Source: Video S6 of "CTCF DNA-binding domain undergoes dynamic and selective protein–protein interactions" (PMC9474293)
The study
CTCF is a DNA-binding insulator protein that helps organise chromatin in three dimensions. The authors study how CTCF and its separate domains behave in mammalian cell nuclei and with purified proteins, using light-induced clustering reporters, imaging, genomics and insulator reporter assays.

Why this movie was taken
It follows full-length CTCF made from its own gene, rather than an overexpressed fragment, in living cells during mitotic exit. The cells are human U2OS with HaloTag knocked in at the start of the CTCF gene (heterozygous), labelled with the dye JF549; no drug treatment is mentioned. Red is HaloTag-CTCF; there is no separate DNA or membrane marker. One panel, a single focal plane on a DeltaVision OMX system, one image every 15 min for 240 min (17 frames), with the clock printed. Scale bar 2 µm. Images in a series were scaled to the same minimum and maximum; representative images were deconvolved, but whether this movie was is not stated. How the printed 0 min relates to metaphase is unclear.

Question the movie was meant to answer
How is CTCF distributed in the cell during mitotic exit, and does that distribution change over time?

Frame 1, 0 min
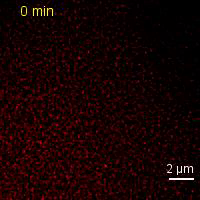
CTCF binds specific DNA motifs through its zinc fingers. In interphase nuclei it stops cohesin as cohesin extrudes chromatin, which sets loop anchors and domain boundaries. Other work shows that these loops and domains are lost in mitosis, when chromosomes condense and the nuclear envelope breaks down. How much CTCF stays on mitotic chromosomes varies with cell type and method. At exit, the envelope re-forms around the decondensing chromatin, and CTCF must be imported and find its sites again. HaloTag on one endogenous allele lets JF549 report this at near-native dose, so any clusters that appear should not come from overexpression; the untagged CTCF is invisible.

At 0 min the tagged CTCF is dispersed. Weak, grainy signal spreads over a region more than 10 µm across and fades gradually toward one corner, with no nuclear rim, no chromosome-shaped concentration and no persuasive foci. This fits a mitotic cell in which CTCF mixes with the cytoplasm and is not strongly enriched on chromosomes. Without a DNA marker the stage is unproven, and a rounded cell lying mostly outside the focal plane could look similar. The fine grain is close to noise at this signal level, so I would not read it as CTCF clusters.

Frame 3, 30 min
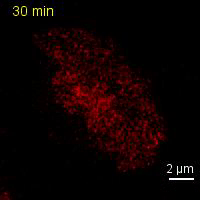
CTCF changes from a dispersed pool to one bounded compartment, most likely the chromatin of a nucleus re-forming at mitotic exit. At 15 min it still filled the field, but its signal had about doubled since 0 min and was denser toward the middle, probably because more of the cell body had come into the focal plane. By 30 min it fills an irregular, elongated body about 14 by 5-6 µm, and the surroundings are nearly dark. The probable causes are importin-driven uptake once the envelope seals and rebinding to decondensing chromosomes; in HeLa cells CTCF is imported through nuclear pores within about 10 min of anaphase onset and binds at once (PMC11716112).

The loss outside is clear, but a gain inside is not: the body is no brighter overall than this region was at 15 min, and total CTCF in the plane drops by about two thirds. Relocation remains the best reading, but the pool may also have been divided between two daughters, and a shift in focus may account for part of the loss. This signal cannot separate binding from import.

Inside, CTCF is uneven: a denser band lies along one side, with dimmer patches that could be chromatin-poor gaps or early nucleoli. I see no discrete clusters. The small signal at the field edge could be a sister or neighbouring nucleus.

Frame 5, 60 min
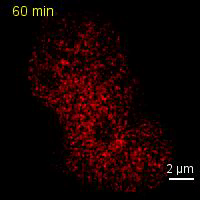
The re-forming nucleus is expanding, as expected in early G1 when chromatin decondenses and import through new pores swells the nucleus. Its area in the plane grows by about 40%, somewhat more than half of it by 45 min, and the body is now about 8 µm across its two broad lobes. CTCF signal also strengthens, but only up to 45 min; between 45 and 60 min it holds steady while the area still grows. With the surroundings already dark at 30 min, and CTCF import known to finish early in HeLa cells (PMC11716112), relocation alone may not explain the gain. New synthesis may contribute, as could more of the nucleus settling into the focal plane as it flattens.

CTCF is also becoming excluded from roundish areas about 1.5-2 µm wide. The one by the edge of the upper lobe is already distinct at 45 min, and the one near the notch between the lobes becomes clear by 60 min. These are probably nucleoli assembling as rDNA transcription resumes, though no nucleolar marker confirms it. A denser CTCF patch lies beside the notch gap. Elsewhere CTCF looks grainy, but the specks cannot be matched between time points, so I would not call them clusters.

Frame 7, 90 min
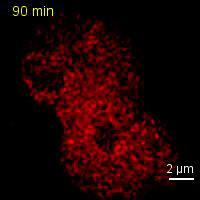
The nucleus is settling into an early G1 layout: CTCF fills most of the interior and is kept out of increasingly distinct compartments. The gap near the notch stays in about the same place throughout and is now about 1.7 by 2 µm. The one in the upper lobe was less distinct at 75 min but is now more than 2 µm across, with a thin border of CTCF along the nuclear edge. Persistence and growth strengthen the nucleolus reading, since prenucleolar material fuses and enlarges as rRNA synthesis resumes. However, the upper gap could partly be a nuclear fold or a focus shift. Another gap in the lower lobe at 75 min did not last.

The nucleus shows no net growth by 75 min, then gains about a fifth in area by 90 min. CTCF signal rises the other way round, in one step at 75 min, and then holds while the area grows. Holding brightness in a larger nucleus fits continued import or synthesis. The step itself is less secure, because the grain coarsens at the same moment, which suggests a change in focus or processing.

The dense patch beside the notch gap persists, perhaps as CTCF-rich perinucleolar chromatin, although the middle of the nucleus is dense in general. The coarser grain does not demonstrate clustering.

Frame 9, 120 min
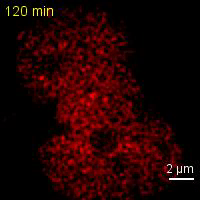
The early G1 nucleus is still enlarging, mainly by spreading in its lower lobe, which widens from about 9 to 11 µm, with more than half of the gain by 105 min. The neck stays near 6 µm, so the lobes stand out more. Import-driven swelling, chromatin decondensation and flattening of the cell as it respreads could all contribute, and one plane cannot separate them. CTCF brightness no longer rises, perhaps because accumulation now only keeps pace with expansion.

The compartment near the neck, blurred at 105 min, is now rounder and sharper, about 2 by 2.3 µm, which strengthens the nucleolus reading. CTCF stays dense along parts of its border, although the patch noted earlier is less distinct. The upper gap has softer, patchier edges than at 90 min, but it persists at nearly 2 µm across and is about as CTCF-poor as before. Its survival over several time points favours a nucleolus there too, although a fold is still possible. Bright specks in the neck are not traceable between time points, so persistent CTCF clusters remain unproven.

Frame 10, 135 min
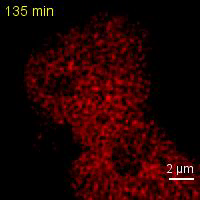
The nucleus moves by about 2 µm, and its internal layout travels with it. The upper compartment shifts by about 1.8 µm and the neck compartment by about 2.4 µm in nearly the same direction, so the two end slightly farther apart, about 8.2 µm against 7.6 µm. The daughter cell is probably respreading or migrating in G1, with its cytoskeleton pulling on the nucleus. Stage drift could produce the shared part of the motion, but not the small difference between the two ends; tilt could.

The upper compartment stands out clearly and is nearly 2 µm wide, as before. Because both compartments keep their identity while the nucleus moves, they are probably real internal structures, most simply nucleoli. The neck compartment is still over 2 µm across but more irregular, perhaps because the focal plane now cuts it differently. CTCF beside it is dense, but not clearly denser than elsewhere in the nuclear interior, so a special perinucleolar enrichment is not established.

The upper lobe has widened from about 9 to 10 µm, so expansion seems to continue there. The lower lobe is now cut off by the field edge and cannot be measured. CTCF shows no clear further rise and still no traceable clusters.

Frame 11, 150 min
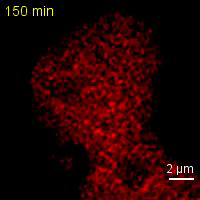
The nucleus is now changing shape as well as moving. The notch and the neck compartment travel together by a little over 1 µm, away from the upper lobe, while that lobe's far end hardly moves. The distance from its tip to the notch therefore lengthens by about 1 µm, and the neck appears somewhat narrower, nearer 5 µm than 6. Cytoskeletal pulling on a soft G1 nucleus could stretch it this way, but tilt or a focus shift could too, since the outer side of the neck is dim and ragged. Stage drift alone would move everything equally, so it cannot explain all of the change.

A separate CTCF-containing body, about 1-1.5 µm across, appears in the notch just outside the main outline, where only a faint fleck was seen at 135 min. It is probably the edge of a nuclear lobe coming into the plane, but a micronucleus left by division is possible; without a DNA marker I cannot tell.

The upper lobe stays about 10 µm wide, so expansion has probably slowed there. Both CTCF-poor compartments remain but are patchier, perhaps because the plane now cuts them off-centre. CTCF beside the neck compartment is no denser than is usual for the interior. Several brighter specks appear in the neck, but they cannot be matched convincingly to earlier ones, so stable clusters remain unproven.

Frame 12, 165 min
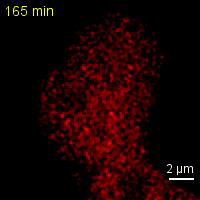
The nucleus keeps deforming instead of simply drifting. The notch, the neck compartment and the upper compartment all shift by about 1-1.4 µm in the same direction, while the upper lobe's far end stays almost in place. Its tip-to-notch distance lengthens again by about 1 µm and the lobe narrows from about 10 to 9-9.5 µm. Two intervals of the same stretch make cytoskeletal pulling on a soft G1 nucleus more likely than drift, although tilt could contribute because the far end is now dim and ragged.

The upper compartment, still about 2 µm wide, travels with its thin CTCF border at the nuclear edge and a denser patch on its neckward side. This makes a nucleolus more plausible than a passing fold.

CTCF looks somewhat dimmer overall. Defocus or bleaching could explain this, so I would not infer loss of CTCF. Individual specks do not shift consistently with the compartments, so persistent clusters remain unproven.

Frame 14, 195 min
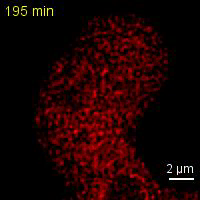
The early G1 nucleus now bends as well as stretches. The flank opposite the old notch starts to indent by 180 min and is a broad concavity by 195 min, while the notch slides away from the upper lobe and becomes shallow. The narrow neck is lost, and this part of the nucleus is now about 7 µm across. Uneven cytoskeletal forces on a soft nucleus probably reshape it, though rotation through the focal plane could contribute. Both CTCF-poor compartments remain about 9 µm apart, as at 165 min, so the stretch between them has paused and the notch no longer marks a fixed internal site.

The upper compartment is largest and clearest at 180 min, then narrower and patchier. The neck compartment is now close to the field edge, with CTCF beside it no denser than elsewhere in the interior. The persistence of both through the bending supports nucleoli over folds.

CTCF signal returns at the upper lobe's far end, so its earlier dimness was probably focus rather than loss. CTCF otherwise stays grainy and nuclear, without traceable clusters.

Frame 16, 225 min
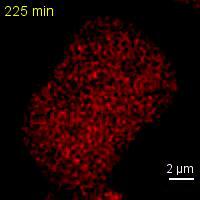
The G1 nucleus keeps remodelling: its bent upper part broadens into a fuller oval, mostly after 210 min. Across the old concavity the nucleus widens from about 8 to 10 µm, while the narrowing re-forms nearer the lower lobe and is now only about 3-4 µm wide. Uneven cytoskeletal force could squeeze a soft nucleus this way, but rotation or tilt could too, because the upper lobe's tip and flank also shift in different directions. The area of nucleus in view stays almost constant at about 110 µm², so this is a change of shape, with no evidence of further growth.

The upper CTCF-poor compartment is recognisable at 210 min, then breaks into small dim patches, while another dim area appears deeper in the lobe. Its nucleolar identity is again less secure. The neck compartment can no longer be followed near the field edge, although dense CTCF remains beyond the constriction.

CTCF stays nuclear at similar brightness, with dark surroundings. A second CTCF signal enters at the edge of the field beyond the upper lobe at 225 min, probably a neighbouring nucleus, perhaps the sister. The brightest specks, about 0.5 µm wide, have no convincing counterparts at 210 min, so stable clusters remain unproven.

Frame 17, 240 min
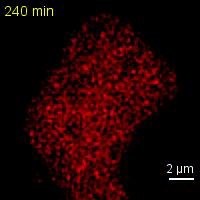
The G1 nucleus is relaxing slightly, and CTCF stays distributed through it. The constriction toward the lower lobe is less pinched and is now filled continuously with CTCF, about 4-5 µm wide, where signal was thin and ragged at 225 min. I therefore read that earlier narrowing less as a true squeeze and more as tilt or focus, although a brief cytoskeletal pinch remains possible. The upper part keeps its width of about 10 µm.

CTCF-poor patches remain unstable. A dim area deep in the upper lobe persists in roughly the same place, while gaps of about 1 µm appear in the middle and beside the concave flank. None can be confidently traced to the earlier compartments, so nucleolar identity is unproven here.

Over the whole movie, CTCF's main redistribution is the early one, from dispersed to nuclear by 30 min. Its nuclear brightness then rises in two steps, by 45 and by 75 min, the second alongside a coarsening of the image. It then stays broadly level within about 15%, and CTCF stays nuclear as the nucleus grows until about 120 min and later changes shape. Bright specks still do not recur in place, so this movie gives no evidence for large, stable CTCF clusters, though 15 min sampling would miss short-lived ones.

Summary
CTCF binds DNA motifs and, in other work, stops cohesin to set chromatin loops. These loops are lost in mitosis and rebuilt at exit; in U2OS cells, stable CTCF binding is lost in mitosis (PMC12315709). Here, tagged endogenous CTCF was dispersed at 0 and 15 min, with no visible nuclear boundary, as expected if the envelope was open and CTCF mixed with cytoplasm. By 30 min it filled one bounded body while its surroundings darkened, probably through nuclear import and chromatin rebinding. Total signal in the plane fell by about two thirds, so division of the pool between daughters or a focus shift may also contribute. CTCF brightness rose in two steps, by 45 and by 75 min, then stayed broadly level while the nucleus grew to about twice its 30 min area by 120 min. CTCF-poor compartments, probably nucleoli, appeared by 45-60 min; both stayed traceable to 195 min. From 135 min the nucleus moved, stretched and bent, probably under cytoskeletal force, although tilt and focus contribute uncertainty. CTCF remained nuclear and finely uneven to 240 min, with no further large redistribution.

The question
The movie answers partly. It clearly shows that CTCF distribution changes: dispersed at 0-15 min, concentrated in the re-forming nucleus by 30 min, brighter by 75-90 min, then broadly nuclear through 240 min. Within the nucleus CTCF is granular and leaves gaps, seen best at 90 and 135 min. This grain could include small clusters, but its pattern matches the next time point no better than a distant one, and it coarsens abruptly at 75 min as processing or focus would make it. The movie therefore neither establishes nor excludes them. It shows no large, lasting clusters like the bright light-induced puncta in the same study's reporter movies. Without a DNA marker, it cannot fix the mitotic stage or measure retention on chromosomes, and 15 min sampling misses the transition itself.

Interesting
1. CTCF brightness held or rose while the nucleus grew (30-120 min), although its surroundings were already dark. In HeLa cells CTCF import finishes within about 10 min of anaphase onset and its nuclear concentration then stays stable (PMC11716112), so growth at steady brightness may need new synthesis. Confidence is low, because flattening, focus and processing could contribute. Whole-cell z-stacks and pulse-chase labelling with two Halo dyes would separate old from new CTCF.

2. Two CTCF-poor compartments kept their identity for over two hours (60-195 min), through movement and bending, while the distance between them grew from about 7.6 µm at 120 min to 9 µm at 165 min. They are probably nucleoli, and they serve as internal landmarks for nuclear stretch. Confidence is moderate. A dense CTCF patch lay beside the neck compartment early (60-105 min), but a lasting perinucleolar rim is not established. A live nucleolar marker such as tagged fibrillarin or NPM1, plus a DNA dye, would test both; inhibiting RNA polymerase I would test dependence on rRNA synthesis.

3. The young nucleus stretched and bent (150-225 min) while CTCF stayed nuclear. It may be soft and pulled by the cytoskeleton. Confidence is moderate for reshaping and low for cause. Volumetric imaging with lamin and actin markers, with acute actomyosin or microtubule inhibition, would separate force from rotation.

